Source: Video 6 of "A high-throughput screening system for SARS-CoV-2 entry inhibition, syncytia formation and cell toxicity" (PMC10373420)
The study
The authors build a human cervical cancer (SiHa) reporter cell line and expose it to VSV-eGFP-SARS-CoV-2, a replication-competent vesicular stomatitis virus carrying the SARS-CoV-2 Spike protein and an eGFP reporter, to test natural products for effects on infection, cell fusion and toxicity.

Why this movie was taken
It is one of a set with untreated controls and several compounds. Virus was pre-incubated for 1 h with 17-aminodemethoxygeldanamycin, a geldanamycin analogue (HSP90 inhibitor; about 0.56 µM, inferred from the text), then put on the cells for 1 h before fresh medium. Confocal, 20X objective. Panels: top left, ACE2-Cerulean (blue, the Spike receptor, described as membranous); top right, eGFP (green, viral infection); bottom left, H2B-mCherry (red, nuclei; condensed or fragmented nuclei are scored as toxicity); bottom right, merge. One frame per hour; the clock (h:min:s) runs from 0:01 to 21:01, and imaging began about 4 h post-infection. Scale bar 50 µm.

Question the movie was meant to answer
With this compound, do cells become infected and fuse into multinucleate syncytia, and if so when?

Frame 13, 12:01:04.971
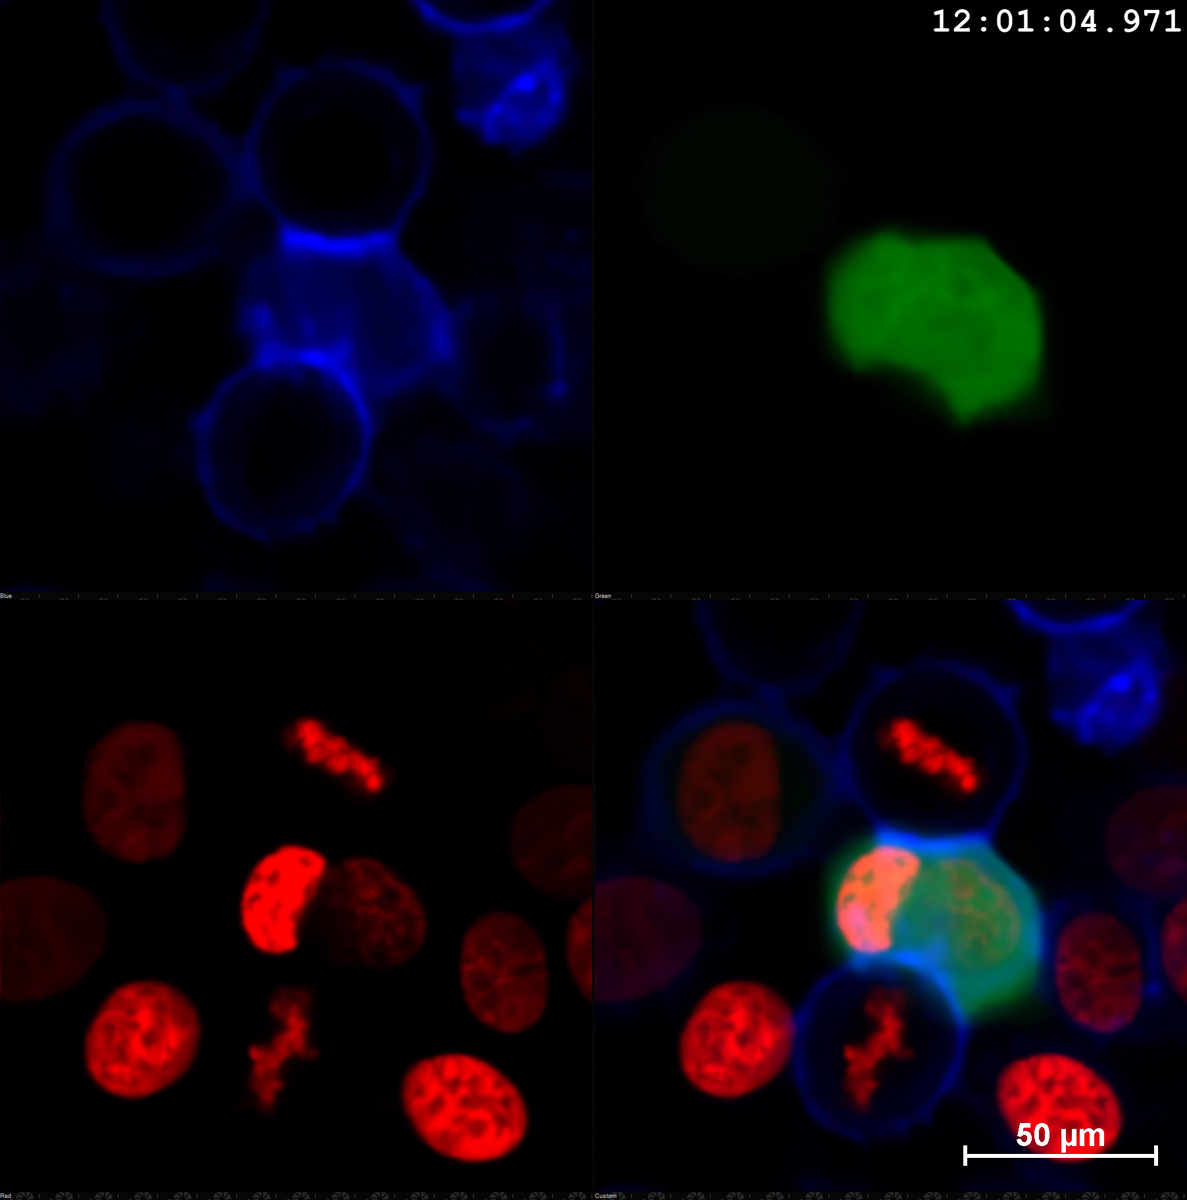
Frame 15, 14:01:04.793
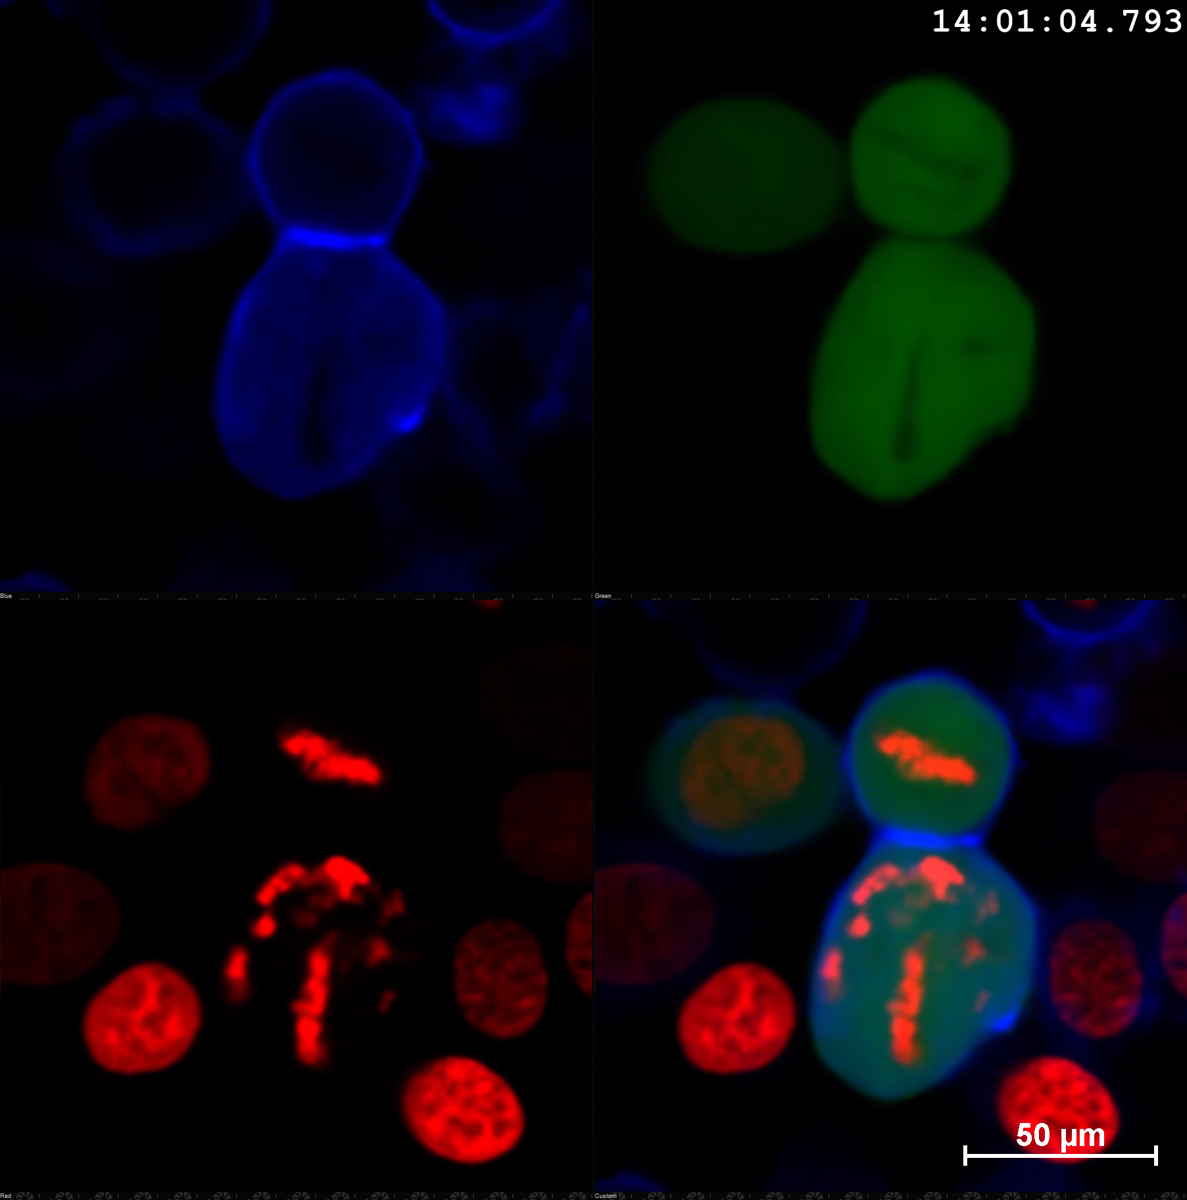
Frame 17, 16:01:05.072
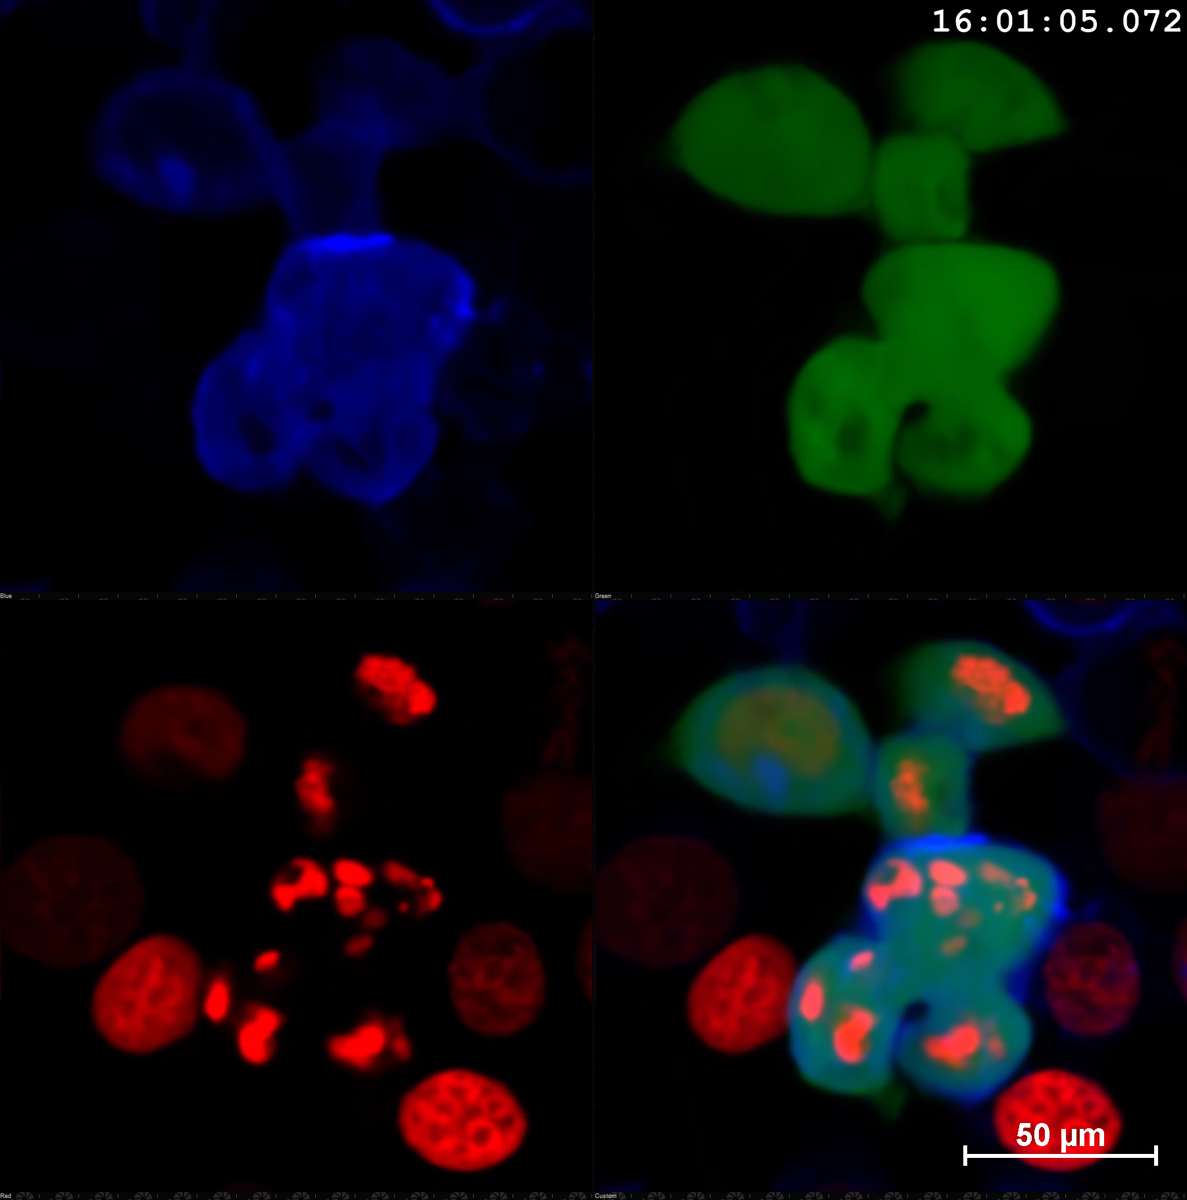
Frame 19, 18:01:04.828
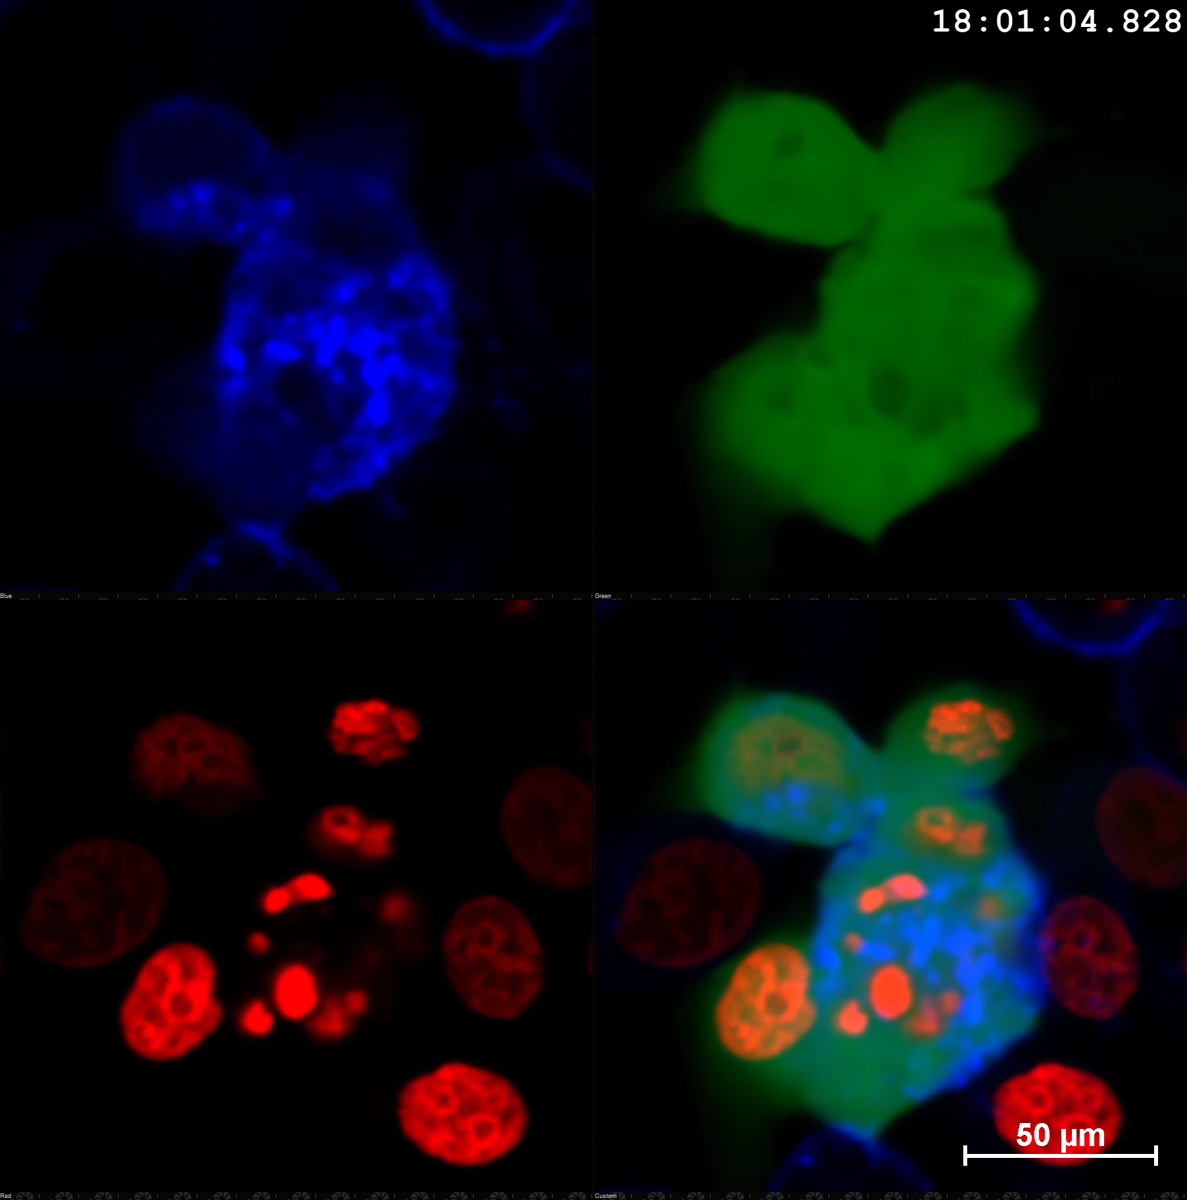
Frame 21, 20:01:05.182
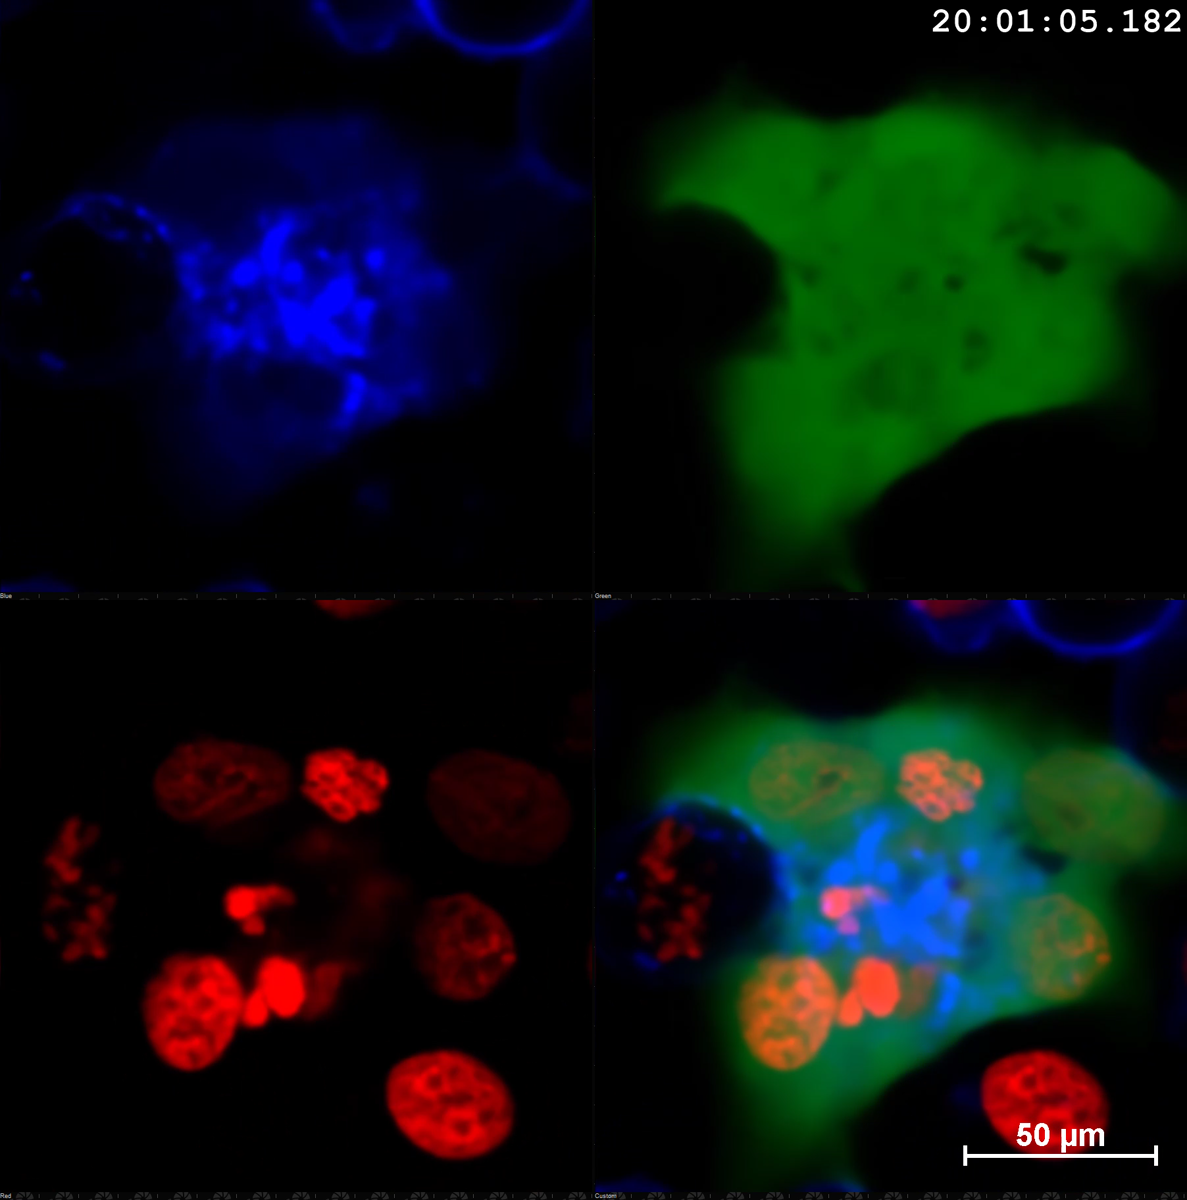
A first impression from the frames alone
Fusion with a mitotic cell drives both resident nuclei into condensed, scattered chromatin that mimics toxicity. Seen: between 12:01 and 13:01 the lower metaphase cell joins the syncytium, and both textured interphase nuclei become clumps and threads. After a furrow at 16:01 that regresses by 17:01, dense round bodies remain in an intact eGFP-filled cell. Established: fusing mitotic and interphase cells causes premature chromosome condensation. Inference: Spike-driven fusion reproduces this, and a screen scoring condensed or fragmented nuclei as toxicity could count it as drug death. The upper mitotic cell gains eGFP in the same hour, so it could also have supplied mitotic kinase activity.

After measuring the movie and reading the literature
Fusing with a dividing cell condenses neighbours' nuclei
In one filmed event, an infected two-nucleus cell fused with a neighbour that was in the middle of dividing, and within the same hour both of its resting nuclei turned into condensed, scattered chromosome-like pieces.

The markers that would prove the cause (phospho-H3, lamin, caspase, CDK1 inhibition) were not imaged, and there is one clear event. What follows is timing and shape.

A green, infected cell with two interphase nuclei sits between two round mitotic cells. For about four hours (frames 10-13) its nuclei share a cytoplasm without condensing. Between 12:01 and 13:01 the lower metaphase cell fuses with it: the ACE2 line between them disappears, eGFP enters the lower cell, and the resident's eGFP falls from 103 to 72. In that hour 2 of 2 resident nuclei change, the bright one to a lobed mass and the dim one to scattered threads. Their red area falls from 12,580 to 6,205 pixels over two frames, or to about 8,100 after adding pieces outside the hand-drawn box. The first reader's observation holds.

The cell does not look like a dying one. The lower plate stays organised for three frames and separates, and a furrow appears and is gone an hour later. Round dense bodies remain, and eGFP is kept to the end.

Cells that join afterwards are an imperfect control. The lower-left nucleus (from frame 19) and the right one (from frame 20) do not scatter, but the first can be measured for two frames only, and the second shrinks by 28% and becomes coarser (CV 0.25 to 0.38). A timing window is suggested, not shown. The control and validation syncytia, without a partner joining in mitosis, do not show scattered condensed nuclei. In the proscillaridin movie a mitotic neighbour may join without effect, but its state is unreadable. There is no clear repeat in five other movies.

Premature chromosome condensation is the best explanation, about 85% likely for this event; kinase transfer is inferred. The upper mitotic cell keeps its ACE2 border, so the lower cell is the better donor, but a contribution is not excluded.

The paper scores condensed or fragmented nuclei as toxicity, so a still of this cell could be miscounted. The screen was imaged at about 12 hours, this is near 17, and the drug condenses nuclei without virus. Nothing shows that published counts were affected.

The passages and four figures opened do not report it; Fig. 7, with this compound's toxicity curve, was not opened. The nearest paper opened reviews the effect, known since 1970 with Sendai virus, and its confusion with death. Micronuclei in Spike syncytia are known. What remains new is one live Spike-driven case, not found in my searches.

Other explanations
1) Apoptosis or drug/viral toxicity (about 7%). For: drug alone gives roughly 10-18% condensation (Supp. Fig. 4), virus up to 17%; no caspase test. Against: coincidence with fusion, continued segregation and furrow, eGFP retained 8 h. Late damage in Video 2 looks different (ringed chromatin at frame 34).
2) Residents entered mitosis on their own (about 6%). For: the dim nucleus is somewhat coarse in frames 12-13, and nuclei in one cytoplasm can cycle together. Against: the right neighbour is at least as textured (CV 0.23-0.25) without scattering at that time; the bright nucleus looks smooth at 13, though saturated.
3) Focus or drift (about 2%): neighbours unaffected.
Sub-question within PCC: the upper mitotic cell as a donor. For: eGFP 0, 33, 68 in frames 13-15, abrupt beside the left cell's 4.5, 9.8, 24. Against: its ACE2 border persists. A narrow pore, own infection, or a contribution cannot be separated.

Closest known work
Nearest opened: PMC2974731, review. PCC described in 1970 by Johnson and Rao using Sendai-virus fusion of mitotic and interphase cells; cyclin B/Cdk1 supplied by the mitotic cell; HIV Env/CD4 fusion used later for mitotic catastrophe; PCC confused with a form of cell death. Same mechanism and confusion. Left as new: the Spike-ACE2 fusogen and a live hour-by-hour record, one event.
PMC8530504 (opened by keyword; abstract): micronuclei in Spike/ACE2 syncytia, about 4 each. Similar end state; no mitotic-partner passage found.
PMC8664391 (opened by keyword): Spike syncytia may enter multipolar mitosis; no PCC passage found.
PMC8220125 (opened by keyword): Spike fusion with clumped or lysed nuclei, attributed to nuclear fusion.
PMC8242027, PMC1972339 (not opened, search openings only): PCC by mitotic fusion as an assay.
PMC9485224 (not opened, abstract only): induced fusion in fly neuroblasts.

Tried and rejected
Miscounted toxicity in the published screen: possible in principle, not shown; the screen was imaged at about 12 hpi, this event is at about 17 hpi, and drug-only condensation involves no viral fusion. Upper cell as sole donor: disfavoured by its persistent ACE2 border, not excluded as contributor. H2B total intensity: rejected, saturated. Component count as proof: rejected, noisy before fusion. Video 9 as repeat or clean counter-example: unreadable. Late joiners as a strict control: weakened, because one coarsens and the upper daughters still hold condensed chromatin in frames 19-22. Slow mitosis: plates last about 7 h (upper) and 5 h (lower), against about 1 h in one uninfected division; delay also occurs in Videos 2 and 9, so a drug cause is not shown.

